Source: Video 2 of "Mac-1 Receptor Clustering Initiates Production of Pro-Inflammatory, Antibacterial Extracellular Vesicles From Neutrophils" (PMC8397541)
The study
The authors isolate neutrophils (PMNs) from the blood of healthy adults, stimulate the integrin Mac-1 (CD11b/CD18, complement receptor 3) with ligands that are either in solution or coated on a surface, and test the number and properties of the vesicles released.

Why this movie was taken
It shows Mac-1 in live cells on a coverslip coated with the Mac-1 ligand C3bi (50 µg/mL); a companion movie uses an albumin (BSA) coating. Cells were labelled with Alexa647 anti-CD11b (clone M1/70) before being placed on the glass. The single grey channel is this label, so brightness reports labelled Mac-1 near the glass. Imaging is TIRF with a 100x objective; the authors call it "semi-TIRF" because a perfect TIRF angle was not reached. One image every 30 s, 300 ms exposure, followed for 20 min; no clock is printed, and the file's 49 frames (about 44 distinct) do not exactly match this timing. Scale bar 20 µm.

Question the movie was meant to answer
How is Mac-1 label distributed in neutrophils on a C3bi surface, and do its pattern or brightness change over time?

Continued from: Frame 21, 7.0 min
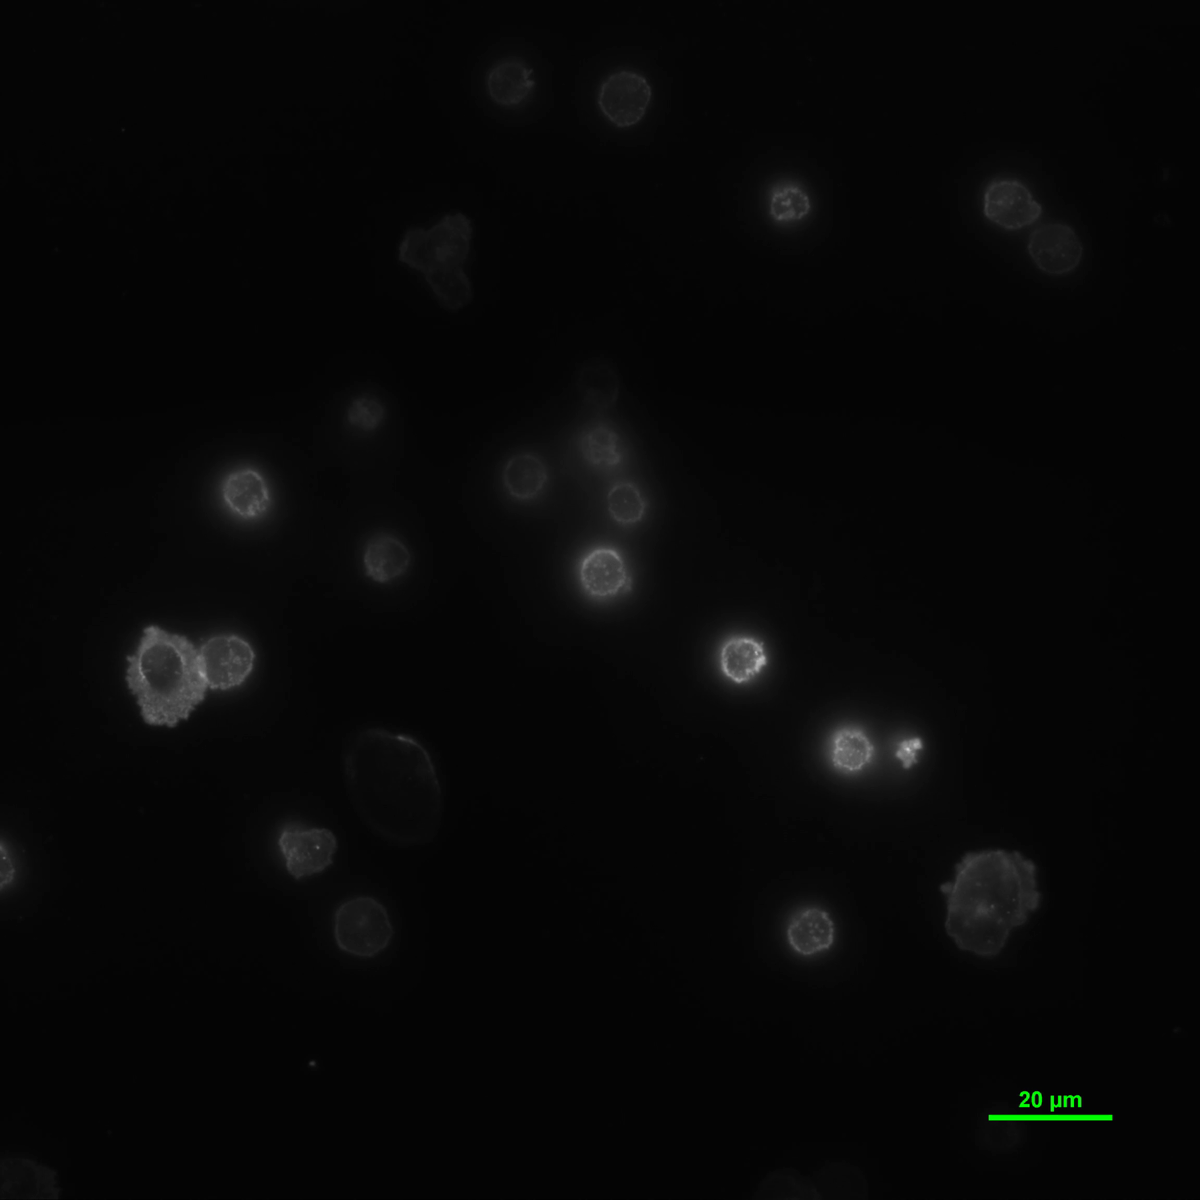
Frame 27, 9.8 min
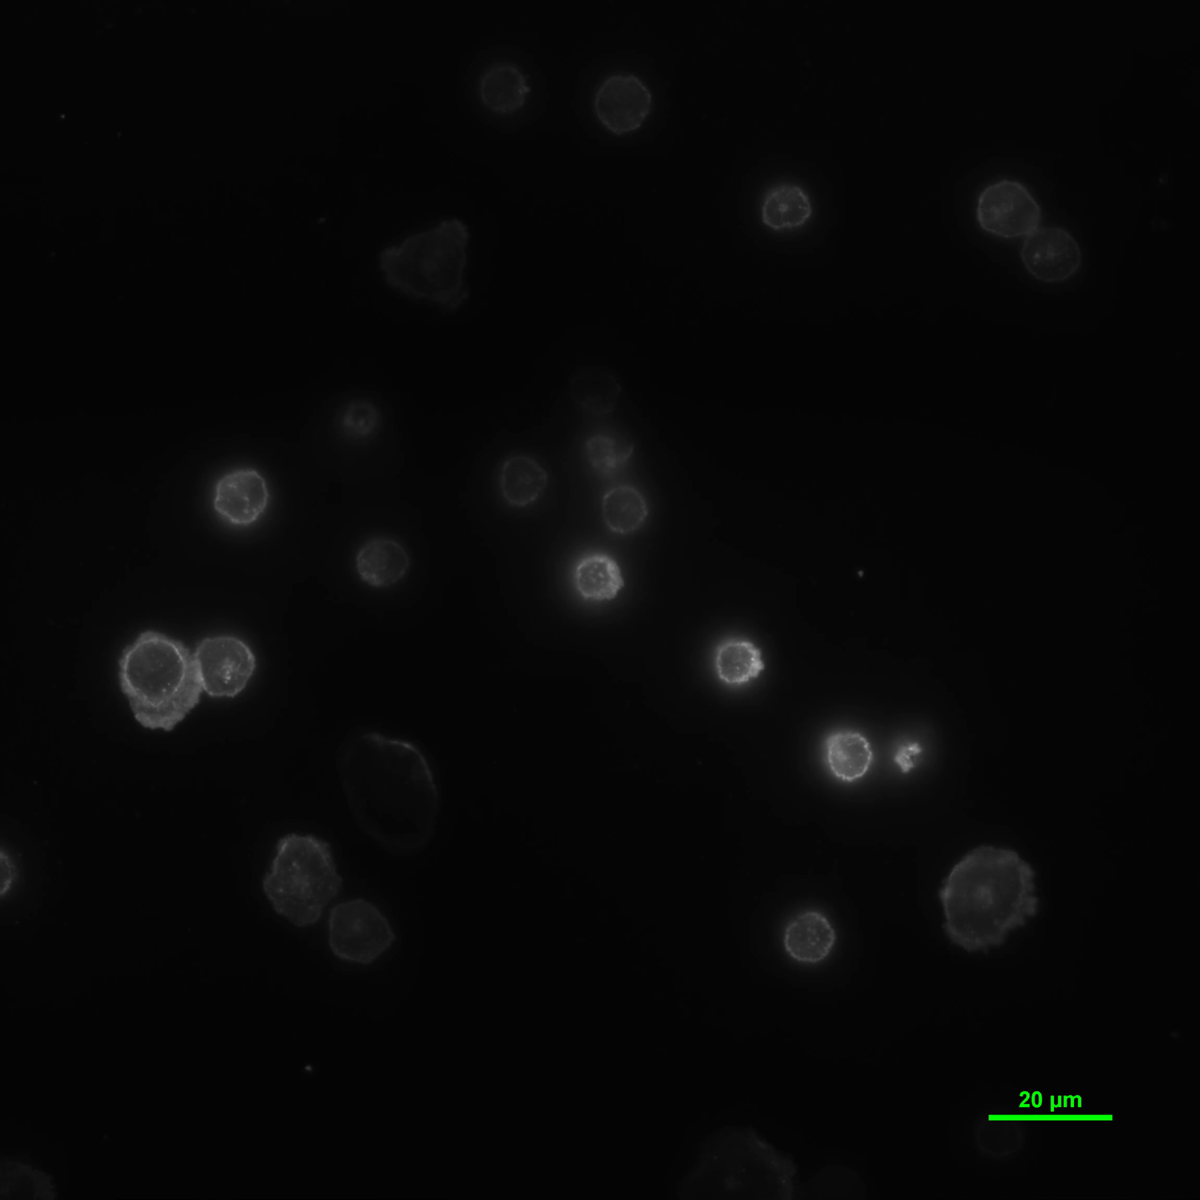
Another neutrophil now spreads on the C3bi, more slowly than the earlier spreaders. The small cell beside the faint oval widens steadily from about 9 to 12–15 µm over nearly 3 min, keeping an uneven margin and scattered Mac-1 dots, and reaches its neighbour. Probably local, intermittent actin protrusions drive this, rather than one rapid lamellar burst. A dim, large cell also enlarges into view at the field edge.

The second spreader keeps its footprint but reorganizes within it. Its Mac-1 band rounds and widens to about 10 µm, leaving lamella mainly on one side, as if the cell body flattens or shifts under cortical tension. The round cell touching it now gathers Mac-1 into a central patch, about 1.4 times its surroundings, so this gathering does not require wide spreading. The first spreader rounds up its outline, and its inner band fades.

Smoothing is not one-way: the central bright cell regains ridges and a lumpy rim as its footprint tightens slightly, while another exchanges ridges for a rim. A faint glow appears beside the compact cluster at 8.4–8.8 min, probably a tethered cell swinging near the glass. Several new specks land and stay, others last one frame; none is seen leaving a cell.

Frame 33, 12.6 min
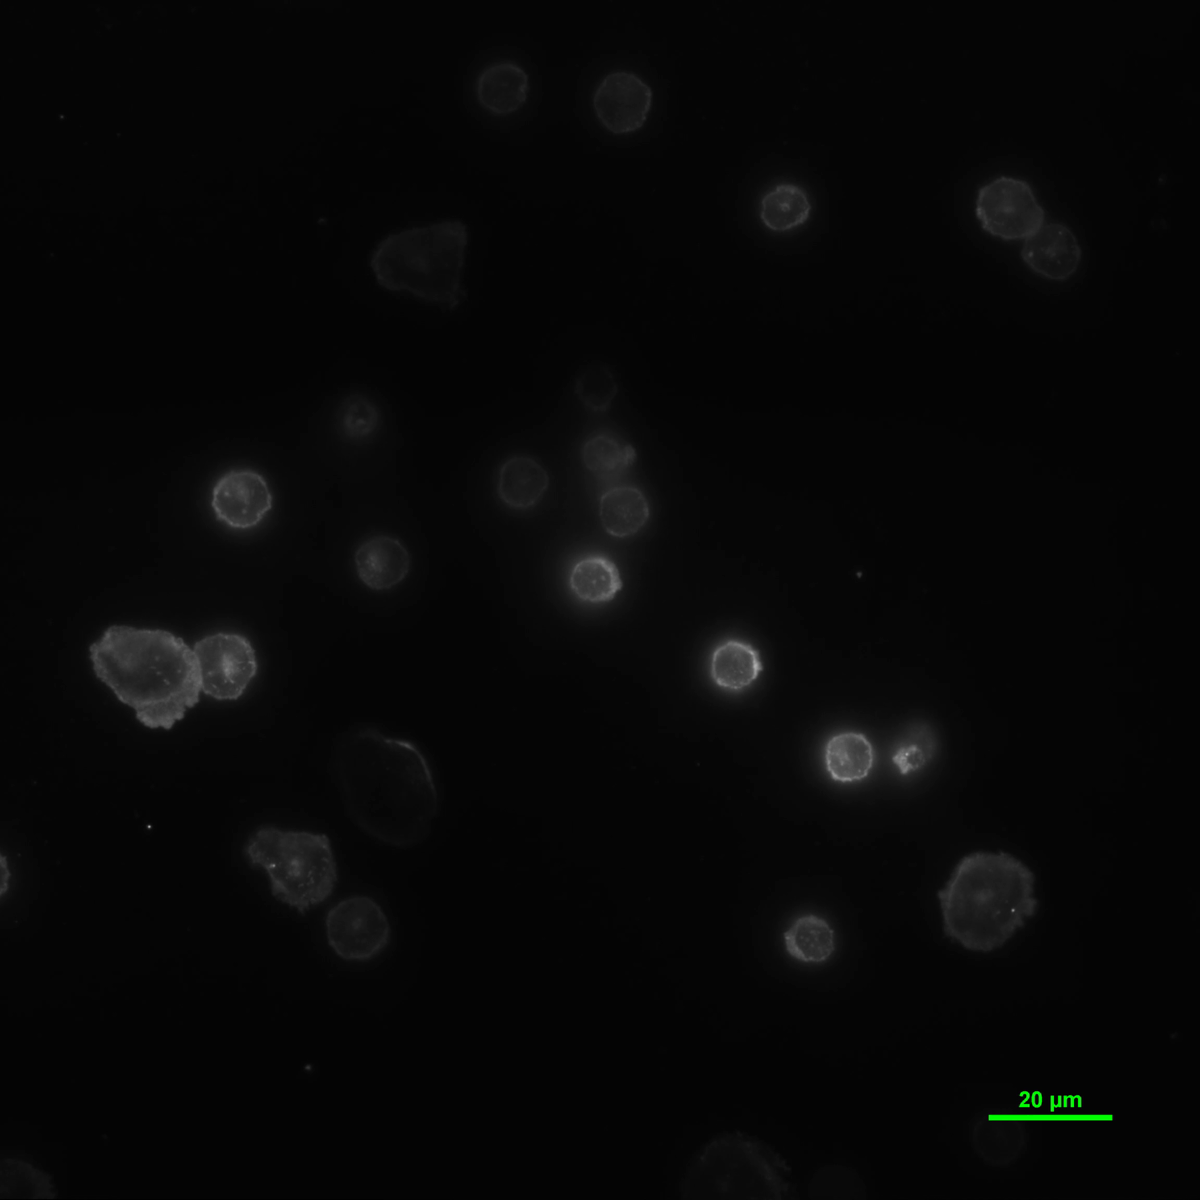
Three neutrophils that have already spread now become directional on the C3bi. The second spreader breaks its near-round outline: a smooth, fairly even lobe pushes out opposite its neighbour, advances about 5 µm by 11.2 min, then stalls and turns jagged. Its Mac-1 band opens toward the lobe and fades, while the older lamella is reduced to scalloped remnants. That fits local actin-driven protrusion with the cell body following, and suggests the band marked a movable cell-body boundary rather than a fixed adhesive ring. The dim spreader also pushes a lobe to one side, reaching about 19 µm by 10.7 min before drawing back to 17 µm.

The slow spreader pulls about 3 µm away from its neighbour, leaving short projections, probably retraction fibres, then extends a lobe on the opposite side by 12.1 min. Its adhesions must be releasing as well as forming, perhaps an early step toward crawling.

Most round cells widen by less than 1 µm, some with smoother rims; in a few, label starts to gather centrally. The glow beside the compact cluster strengthens, so a cell may still be tethered there, or another is settling. Two specks persist on the glass, from 9.8 and 11.2 min, with no release seen.

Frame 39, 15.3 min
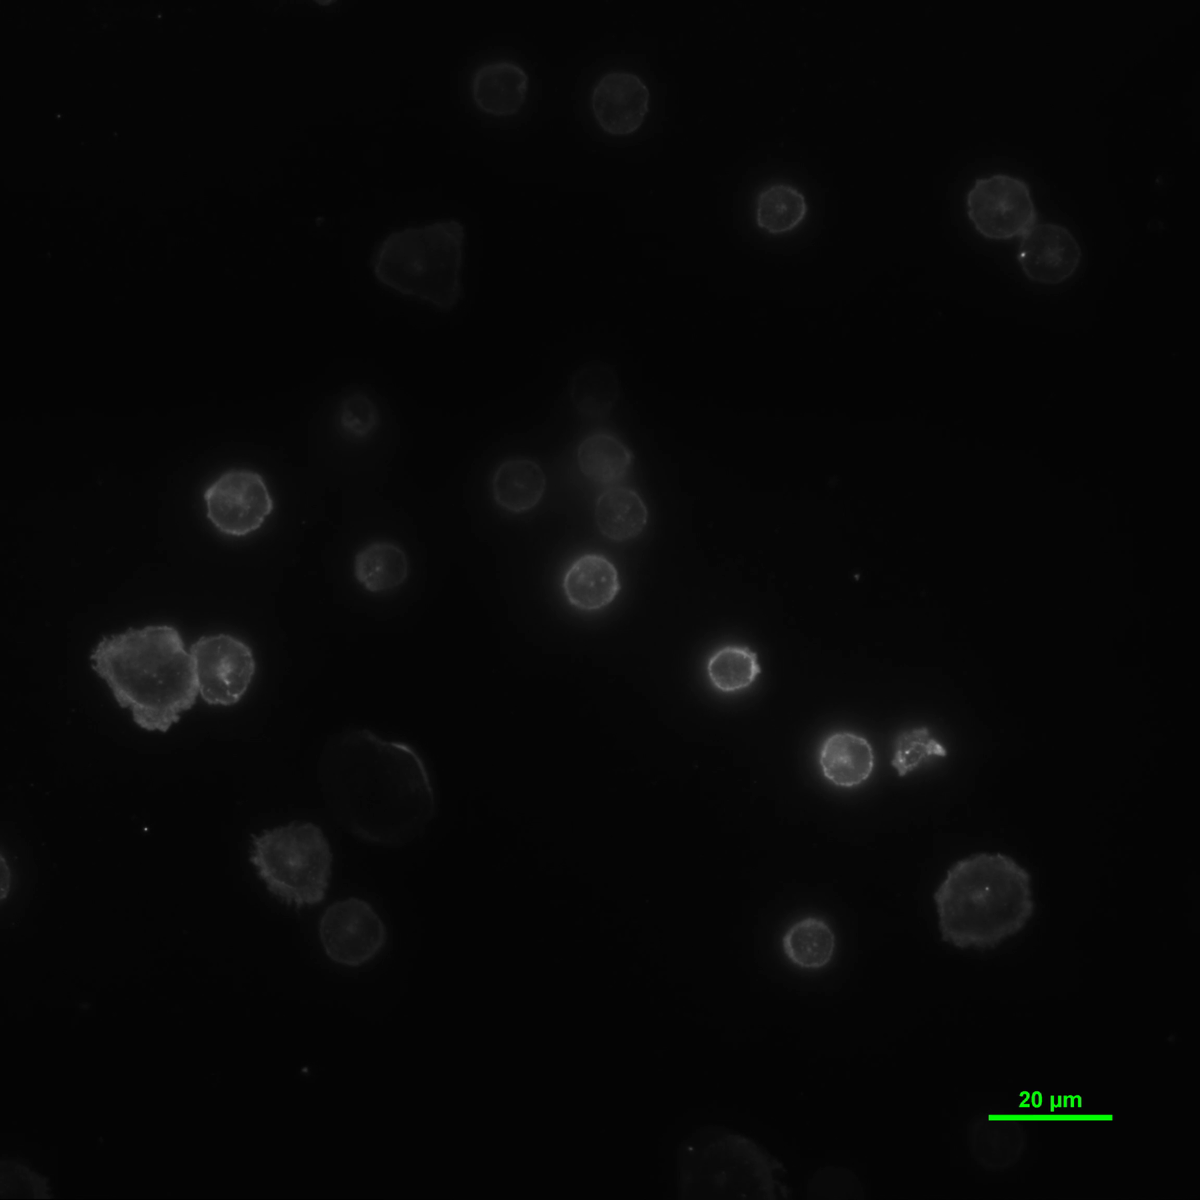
A partly detached neutrophil re-engages the C3bi. By 13.0 min the glow beside the compact cluster resolves into membrane folds, which by about 14.4 min form an irregular Mac-1-rich network roughly 8 µm across, with one bright corner. Its continuity with the old cluster suggests the cell had stayed tethered, which weakens fragmentation as the explanation, although a second cell landing there remains possible. New contact brings existing label into the illuminated layer, so this need not be Mac-1 delivery.

The slow spreader withdraws its lobe by 13.5 min, pushes it out again by 14.4 min and withdraws it a second time, ending compact with a spiky fringe, probably retraction fibres. Its protrusion is repeated and exploratory rather than sustained crawling. The second spreader likewise pulls its lobe back, leaving a long fringe by 14.4 min, without travelling.

Several bright round cells widen slightly, the central one smoothing to nearly 9 µm, while the brightest narrows to an oval with a thick rim. Mac-1 gathers further into central patches in several cells, including the one beside the re-engaging cell, but not in the brightest, so the patch is not simply strong label. A bright dot persists at the edge of a dim cell where it meets its neighbour, perhaps a Mac-1 cluster or vesicle, but no release is seen.

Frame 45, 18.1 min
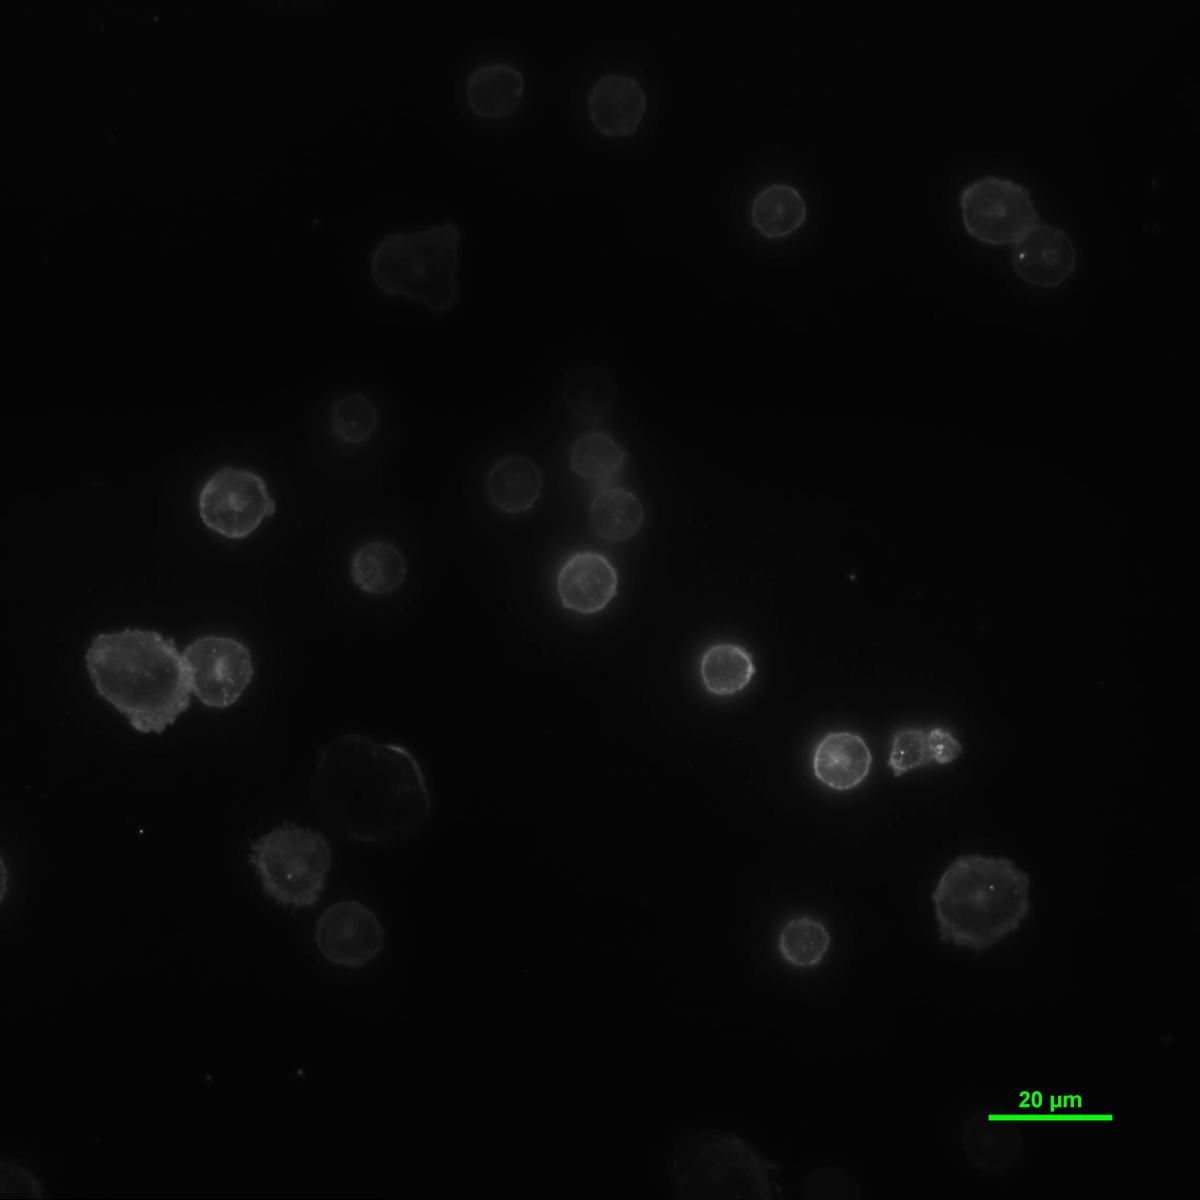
The re-engaged neutrophil extends its contact on the C3bi in a new direction. Its Mac-1-rich corner narrows into a short projection by about 17.2 min, then widens within a minute into a dotted, folded lobe 5–6 µm across, taking the whole contact from about 9 to 12–13 µm. The older part meanwhile loses most of its network, leaving a dim sheet with an edge and a few dots. The cell body is probably rolling or pushing membrane onto fresh surface past a narrow waist. This two-part shape keeps a second cell, or a fragmenting one, more plausible than I suggested at 15.3 min.

The slow spreader sends a smooth lobe about 3 µm toward the space beside the faint oval by 16.3 min, its third protrusion and in a new direction, then withdraws it by 17.2 min and is left fringed around much of its edge. It is probing without travelling.

Elsewhere neutrophils consolidate. The thick-rimmed oval cell rounds out to about 8.5 µm as its rim thins, the central cell widens to about 10 µm, and the second spreader's corners smooth into an oval. Their edges even out, while central Mac-1 patches strengthen in several round cells. There is no general brightening, although bleaching could hide a small increase.

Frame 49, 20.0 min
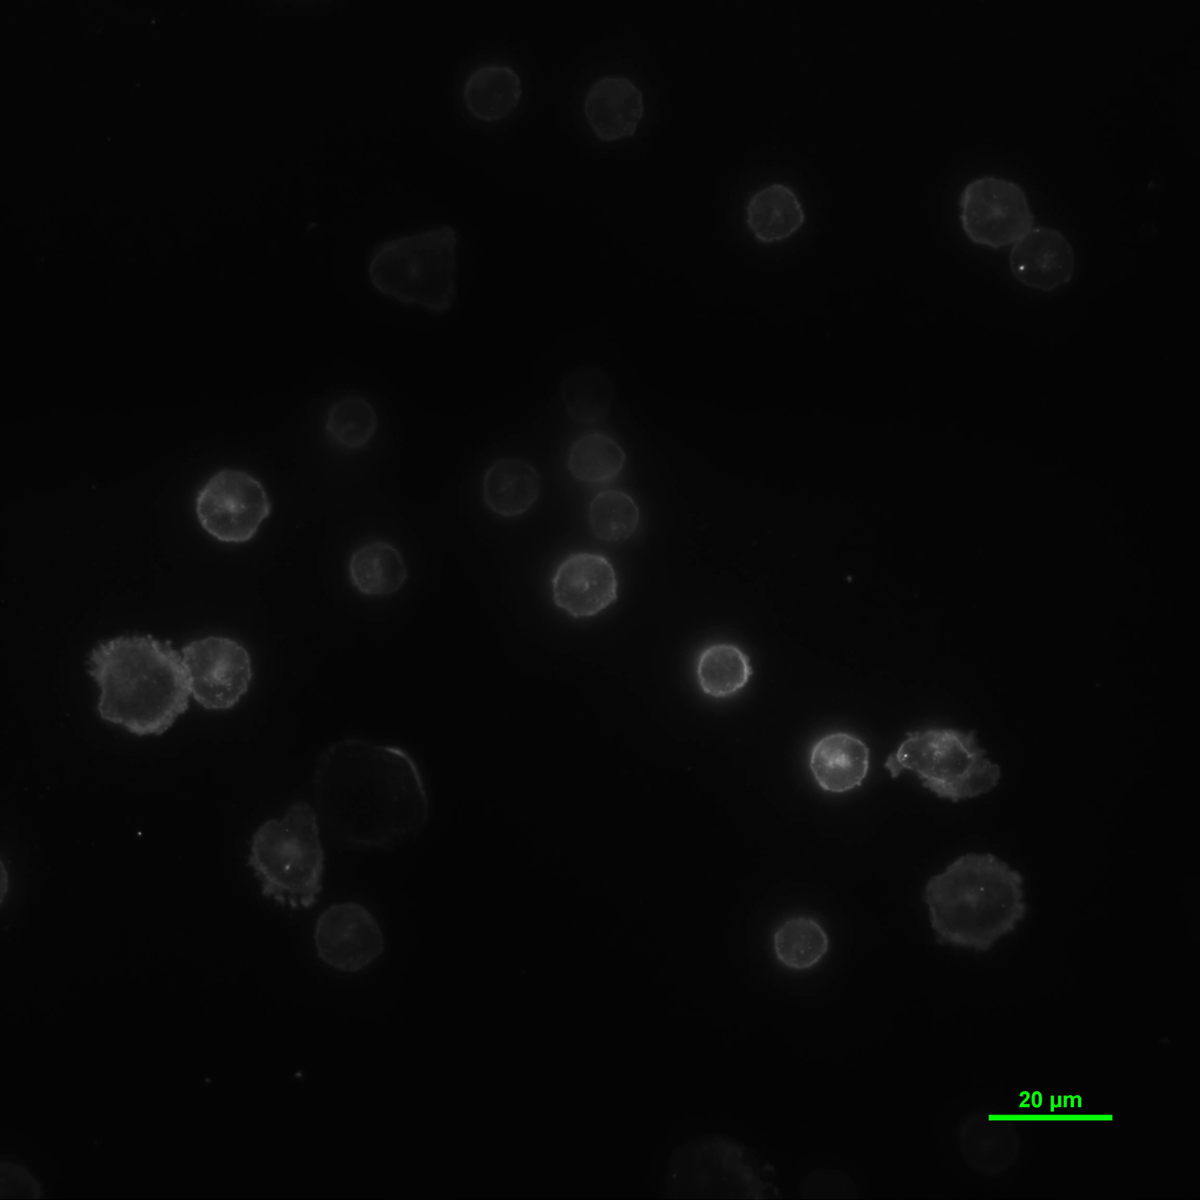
The re-engaged neutrophil finally spreads fully on the C3bi, about 19 min after the first cells landed. Its folded lobe widens the contact from about 12–13 to 17 µm by 19.1 min, then growth slows near 18 µm. Dense Mac-1 ridges and dots thin out, the waist disappears, and an oval Mac-1 band forms with jagged lamella outside it. This again fits actin-driven unfolding. The band spans old contact and new lobe and encloses the persistent bright dot, so one tethered cell is now more likely than the two cells or fragments I considered at 18.1 min.

The slow spreader again extends a smooth lobe about 3 µm beside the faint oval, where it had probed and withdrawn before, while its opposite margin stays fringed. The second spreader loses its bulge and grows spikier, probably by slight retraction.

Most round cells barely change in width, but two now hold Mac-1 patches about 1.6–2 times their surroundings near the centre, while the brightest cell stays even inside its rim. Internalized integrin near the centrosome or central membrane contact could explain them. Mac-1 therefore stays dynamic, tracking folds, edges, cell-body boundaries and the cell centre, with no uniform rise in label or visible vesicle release.

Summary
Human neutrophils meet C3bi through Mac-1 and turn a wrinkled, rounded underside into a flatter contact. No resolved footprint exists at 0.0 min. Cells land from 0.5 min, first showing Mac-1-rich ridges and dots (3.3 min), most simply membrane folds touching the glass. Most stay round but flatten slowly, from about 5–7 µm to 8–11 µm by 20.0 min, as ridges give way to smoother sheets and thin rims.

A few spread widely. The first reaches 17 µm by about 1.9 min, the second spreads after 4.7 min, a dim cell by 7.0 min, another slowly during 7–10 min, and a re-engaged cell at about 18–20 min. Rapid spreading fits actin-driven protrusion as folds unfold; in other work, neutrophil wrinkles hold about 150% extra membrane and spreading on glass takes under 100 s (PMC5575107). A Mac-1 band often appears around the cell body, with jagged lamella outside. Spread cells then repeatedly extend and withdraw lobes (9.8–20.0 min), so adhesions probably form and release, but none travels persistently. Actin, adhesion proteins and integrin activation were not imaged, so these mechanisms are inferred.

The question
Partly answered. Mac-1 label is uneven and changes clearly: ridges, dots and broken rims at early contact (3.3 min), sheets with rims or cell-body bands after flattening (7.0 min), and central patches in several cells later (15.3 and 20.0 min), although the last spreader repeats the ridged stage late. Early brightening accompanies arrival at the glass. Afterwards contacts become dimmer per area. In the brightest cell the mean label halves while the contact area doubles, so its total stays nearly constant: the Mac-1 is spread thinner, not lost or added. Some round cells gain total label as more membrane reaches the glass, which need not be new Mac-1. The movie cannot separate true Mac-1 clustering from folds or show unlabelled Mac-1. In the BSA movie cells also land and flatten; most stay about 7–10 µm, the brightest two reach 12–13 µm with thick rims, and none forms the broad jagged lamellae seen here. That suggests C3bi favours spreading, but it is one field each with few spreaders. No vesicle release is seen.

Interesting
First, a diffuse central Mac-1 patch appears at different times in different cells: in the first spreader by 6.5 min, in a round neighbour of the second by 9.8 min, and in other round cells from about 11–16 min, reaching 1.3–2 times the surroundings. The brightest cell never shows it. It could be internalized Mac-1 near the centrosome, perhaps promoted by antibody crosslinking, or central membrane contact. A round cell on BSA has a similar patch, so it is probably not specific to C3bi. I am confident of the patch, unsure of its cause. Surface-label quenching, a membrane dye and Fab fragments would test it.

Second, dim cells spread while the brightest stays small. Label level therefore does not predict spreading; activation state or the antibody may. M1/70 can interfere with ligand binding, and in mouse macrophages it also triggers signalling (PMC5802769). The mismatch is clear, but few cells spread. An activation-specific reporter and a non-blocking Fab, with tracking of many cells, would test this.

Third, the Mac-1 band reappears in separate spreaders and moves or fades as their shape changes. It probably marks a cell-body boundary rather than a fixed adhesive ring (moderate confidence). Imaging Mac-1 with actin, talin and membrane, plus interference reflection and myosin inhibition, could decide.

